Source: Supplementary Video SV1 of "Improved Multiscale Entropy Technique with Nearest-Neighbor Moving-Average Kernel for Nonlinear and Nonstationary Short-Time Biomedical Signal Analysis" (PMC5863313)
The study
The authors develop an entropy measure for short, irregular biomedical signals and test it on simulated noise, sine waves, ECGs and optical mapping recordings of electrical activity in isolated rabbit hearts.

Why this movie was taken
It is one of two reference recordings used to test the measure on cardiac arrhythmia. An isolated (ex vivo) rabbit heart was put into ventricular tachycardia by burst pacing and its electrical activity was optically mapped. It is a phase movie: different colours stand for different phases of the action potential. No colour key is printed, so which colour is which phase is not stated. Single panel, 64 × 64 pixels. Recordings are described as 3 s long at 600 frames per second; the file has 1992 frames. The dye, pixel size and view of the heart are not given; no scale bar or clock.

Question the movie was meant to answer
How do the phases of electrical activity move across the mapped heart over time, and is there any spatial organisation to them?

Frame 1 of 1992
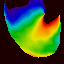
This is an isolated rabbit heart, with its ventricles probably filling most of the mapped area and the apex at the rounded lower end. Ventricular myocytes fire by opening sodium channels, hold a calcium-supported plateau, then repolarise through potassium channels and stay refractory until they recover. Gap junctions pass current from cell to cell, so firing travels as a wave. In a normal beat the His–Purkinje system activates the ventricles almost together; burst pacing has replaced that with ventricular tachycardia, which in other hearts is sustained by a re-entrant circuit or a rapid focus. The recording asks how phase is organised in space and time.

At this instant the myocardium is desynchronised but orderly: neighbouring cells differ only slightly in phase, forming broad, continuous bands from the base side toward the apex, as expected of coupled tissue carrying one large wave rather than fibrillating fragments. Many phases converge at one point beside the notch on the upper side. If the dark notch is tissue at another point in its cycle, rather than unmapped area, that point could be a phase singularity, the pivot of a re-entrant wave; an edge effect is also possible. A single frame cannot show rotation, direction, or which band is the activation front.

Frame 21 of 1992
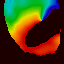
The ventricular myocardium is probably carrying a re-entrant wave, in which excitation keeps circling because the tissue ahead of it has recovered by the time it arrives. The notch is tissue in the dark phase, settling the earlier doubt: it enlarges toward the apex as cells at its leading edge enter that phase, while cells on its basal side leave it, and the dark patch at the base has also cycled onward.

All the bands turn in one sense, clockwise in this view, by roughly a quarter turn near the pivot. The convergence point moves apexward by about an eighth of the mapped heart's width, almost all of it in the first eight or so frames, then holds nearly still while the bands keep turning about it. It stays inside the tissue, which supports a phase singularity over an edge effect. The early jump could be a real shift of the core, but phase is least reliable at the start of a recording, so it is weak evidence of drift. A focus alone would not normally place every phase around one point. At such pivots in other hearts, strong front curvature and refractory tissue keep excitation turning. The apical cells advance broadly together, far from the pivot. A complete turn is still unseen, and the dark phase cannot yet be called depolarised or resting.

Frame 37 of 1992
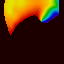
The re-entrant wave keeps turning clockwise around a nearly anchored pivot, now advancing about a further sixth of a turn. The dark sector rotates as a unit there: cells on the far side from its exit edge keep entering the dark phase, the front creeping baseward, while cells near the basal margin leave it and their next-phase bands sweep apexward. Both edges still meet at the same point, which shifts only slightly, strengthening the phase-singularity reading, though a full turn is still unseen.

The apical myocardium enters the dark phase almost together, early in the interval, leaving only small islands at its margin that soon follow. These cells were already close in phase, so this rapid takeover need not mean fast conduction; similar recovery times or a wave arriving from deeper wall could also explain it. Basal cells advance together toward the same phase. The tightly packed bands leaving the dark phase might mark the depolarising front, but crowding is also expected near a pivot, so the phase assignment stays open.

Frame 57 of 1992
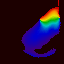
The re-entrant wave turns clockwise by roughly another quarter turn, with its pivot shifting only slightly baseward. Basal cells finish the phases before the dark one and enter it nearly together, leaving a wedge beside the pivot that is still cycling. Behind the dark sector, cells beside the pivot leave it first. That exit edge then sweeps toward the apex and on toward the opposite flank, continuing the circuit. About three quarters of the mapped cells are dark at once midway, because basal cells have entered before most apical cells leave. This does not reveal a long plateau or rest: the map draws a wide range of phases in one dark shade, so the dark sector's extent partly reflects the display.

Late in the interval, apical rim cells leave the dark phase before the tissue just inside them, first in spots, then as an arc that joins the main wave on one side. Excitation may be arriving around the apex or from deeper wall, though an edge effect is possible. Phases also converge at the margin opposite the pivot, perhaps a second, counter-rotating singularity, but the map ends there. A full turn remains unseen.

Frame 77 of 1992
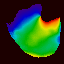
The re-entrant wave turns clockwise by roughly another quarter, bringing the circuit close to one full turn: a dark sector again opens beside the pivot toward the base, much like the opening arrangement. Cells on the flank behind the pivot leave the dark phase in order, then the exit edge spreads quickly into basal myocardium late in the interval. On the other side, cells enter the dark phase more slowly, and that edge creeps apexward. The pivot moves baseward again. Since frame 37 it has shifted by nearly a tenth of the mapped heart's width, so the core wanders within the turn rather than staying fixed.

The apical island closes early as tissue on both sides leaves the dark phase. Central and apical cells then advance almost together, so there is little delay between them. A phase map spreads the cycle almost evenly over its bands (PMC8718715), so it cannot tell whether they are in the upstroke or a slow part of the action potential. The apical rim stays ahead, while a patch on the far flank lags, perhaps from later activation. The convergence at the margin opposite the pivot appears weaker by the end, so a counter-rotating partner remains possible but unresolved.

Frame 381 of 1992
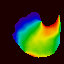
The ventricular myocardium sustains the same re-entrant circuit and completes four clockwise turns since frame 77, without a pause or reversal, settling the earlier doubt about a full turn. A turn takes about 76 file frames on average, roughly 127 ms if played at the stated recording rate. The cycle is not yet steady: apical cells take about 71 to 80 frames per turn in this stretch.

The pivot is less anchored than it first seemed. Over the first two turns it drifts apexward, ending more than a tenth of the mapped heart's width from its frame 77 site. It then largely stops drifting and traces a small loop within each turn. Drift that gives way to circular meander suggests a functional core, held by curvature and refractory tissue, that moves until it settles. Weak anchoring at the new site is also possible.

Basal cells now leave the dark phase later relative to apical cells, whose phase is further advanced. The apical rim again leads its neighbours, so this is a recurring feature: early arrival there, or an edge effect. Phases still converge at the margin opposite the pivot during part of the last turn, which remains unresolved.

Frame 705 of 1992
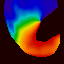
The ventricular myocardium has settled into a steadier form of the same re-entry. One further clockwise turn again takes about 76 file frames and returns the tissue almost to its earlier state, so the cycle length is essentially unchanged. The pivot still traces a small loop, about a twentieth of the mapped heart's width, closes it almost exactly and lies near its frame 381 site at a similar stage. The earlier apexward drift, already levelling off before frame 381, has not resumed: a circular meander around a functional core would look like this, as would weak anchoring to local structure.

The apical cells now leave the dark phase as the main wave reaches them from the flank beside the pivot. The rim starts slightly behind its neighbours and leads only weakly late in the cycle. Its earlier lead was thus not a constant offset; a competing arrival around the apex or from deeper wall may have faded, or an unreliable edge signal may have changed. No clear marginal convergence remains, so a counter-rotating partner, if real, has left the mapped area or disappeared.

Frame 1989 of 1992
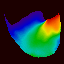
The ventricular myocardium sustains one organised clockwise re-entrant wave to the recording's end. It completes about 17 turns since frame 705 without stopping, reversing or breaking up, and apical cells cycle every 74 to 80 file frames. In the final third of a turn, basal cells enter the dark phase almost together, while apical cells leave it as the exit edge sweeps round the pivot.

The core stays confined. The pivot repeats a loop less than a tenth of the mapped heart's width and creeps only slightly apexward in the last turns. In the last four to eight frames it appears to jump toward the base and adjacent flank, and its phases crowd into a short line. Such lines in other rabbit hearts mark conduction block (PMC8494009). Here no earlier turn in this stretch shows the jump, phase seems nearly to halt across much of the tissue at the same moment, and the opening frames show a similar displacement. Unreliable phase at the end of the record is the likelier cause.

The apical rim does not keep one relation to its neighbours. It alternates between leading and lagging over several turns, lags strongly around frames 1885 to 1937, then leads again by frame 1961. So quick a swing in so thin a layer suggests a poor edge signal, perhaps from motion, more than a real second wave. Phase order at the margin opposite the pivot also reverses briefly in some turns and stays unresolved.

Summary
The isolated rabbit ventricle sustained one organised re-entrant wave. In such tissue, sodium current drives the upstroke, gap junctions pass excitation on, and circulation persists when cells ahead have recovered in time. Here the wave turned clockwise around a pivot between the base and one flank, completing about 26 turns without stopping, reversing or breaking into multiple wavelets. A turn took about 76 file frames, varying from about 71 to 80 at the apex. That is about 127 ms, or nearly 8 turns per second, if file frames match the stated 600 per second (about 3.3 s in all). The true timing is uncertain. If each distinct frame were a consecutive sample, a turn would last only about 32 ms, well below the roughly 52 ms reported in other rabbit hearts in tachycardia (PMC8494009), so the longer value is more likely.

The pivot drifted apexward by more than a tenth of the mapped heart's width over the two turns after frame 77. It then repeated a small loop at nearly the same site for the rest of the recording. Its apparent jumps in the first and last few frames are probably unreliable phase at the ends of the record.

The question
The movie answers this largely, but not completely. Phases move as continuous bands sweeping clockwise around a phase singularity, where all phases meet. Neighbouring cells stay close in phase except near the pivot, so spatial organisation is strong. Apical cells advance nearly together. The arrangement around the pivot repeats every turn, and the kymograph shows the same rhythm at one apical site, although it cannot by itself show rotation. Without a key, the movie cannot say which band is depolarisation. Nor can a surface map show whether the circuit is a scroll wave through the wall or what happens outside the view.

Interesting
First, the pivot drifts and the cycle varies from about 71 to 80 file frames in the early turns; then the pivot settles into a repeated loop while the rhythm steadies. This suggests a functional core that moved to a preferred site, perhaps with weak anchoring there. Confidence is moderate. Comparing the singularity's path with histology and conduction maps, and repeating the induction to see whether the core returns to the same site, would test this.

Second, the apical rim leads its neighbours in the early turns, then alternates between lag and lead over several turns, lags strongly near frame 1900 and leads again by frame 1961. A reversed phase order at the margin opposite the pivot comes and goes, only partly in step with it. A second arrival around the apex or from deeper wall could contribute, but a thin layer changing this fast looks more like motion or weak signal at the edge. Confidence is low. Panoramic mapping with motion correction and intramural electrodes would decide.

Third, cells spend about 44% of each cycle in the dark phase, but the map draws that whole range of phases in one shade, and phase displays spread the cycle nearly evenly in time (PMC8718715). The dark phase therefore measures neither plateau nor rest, and the movie cannot say whether an excitable gap exists. Voltage traces and timed extra stimuli that reset the tachycardia would show this.

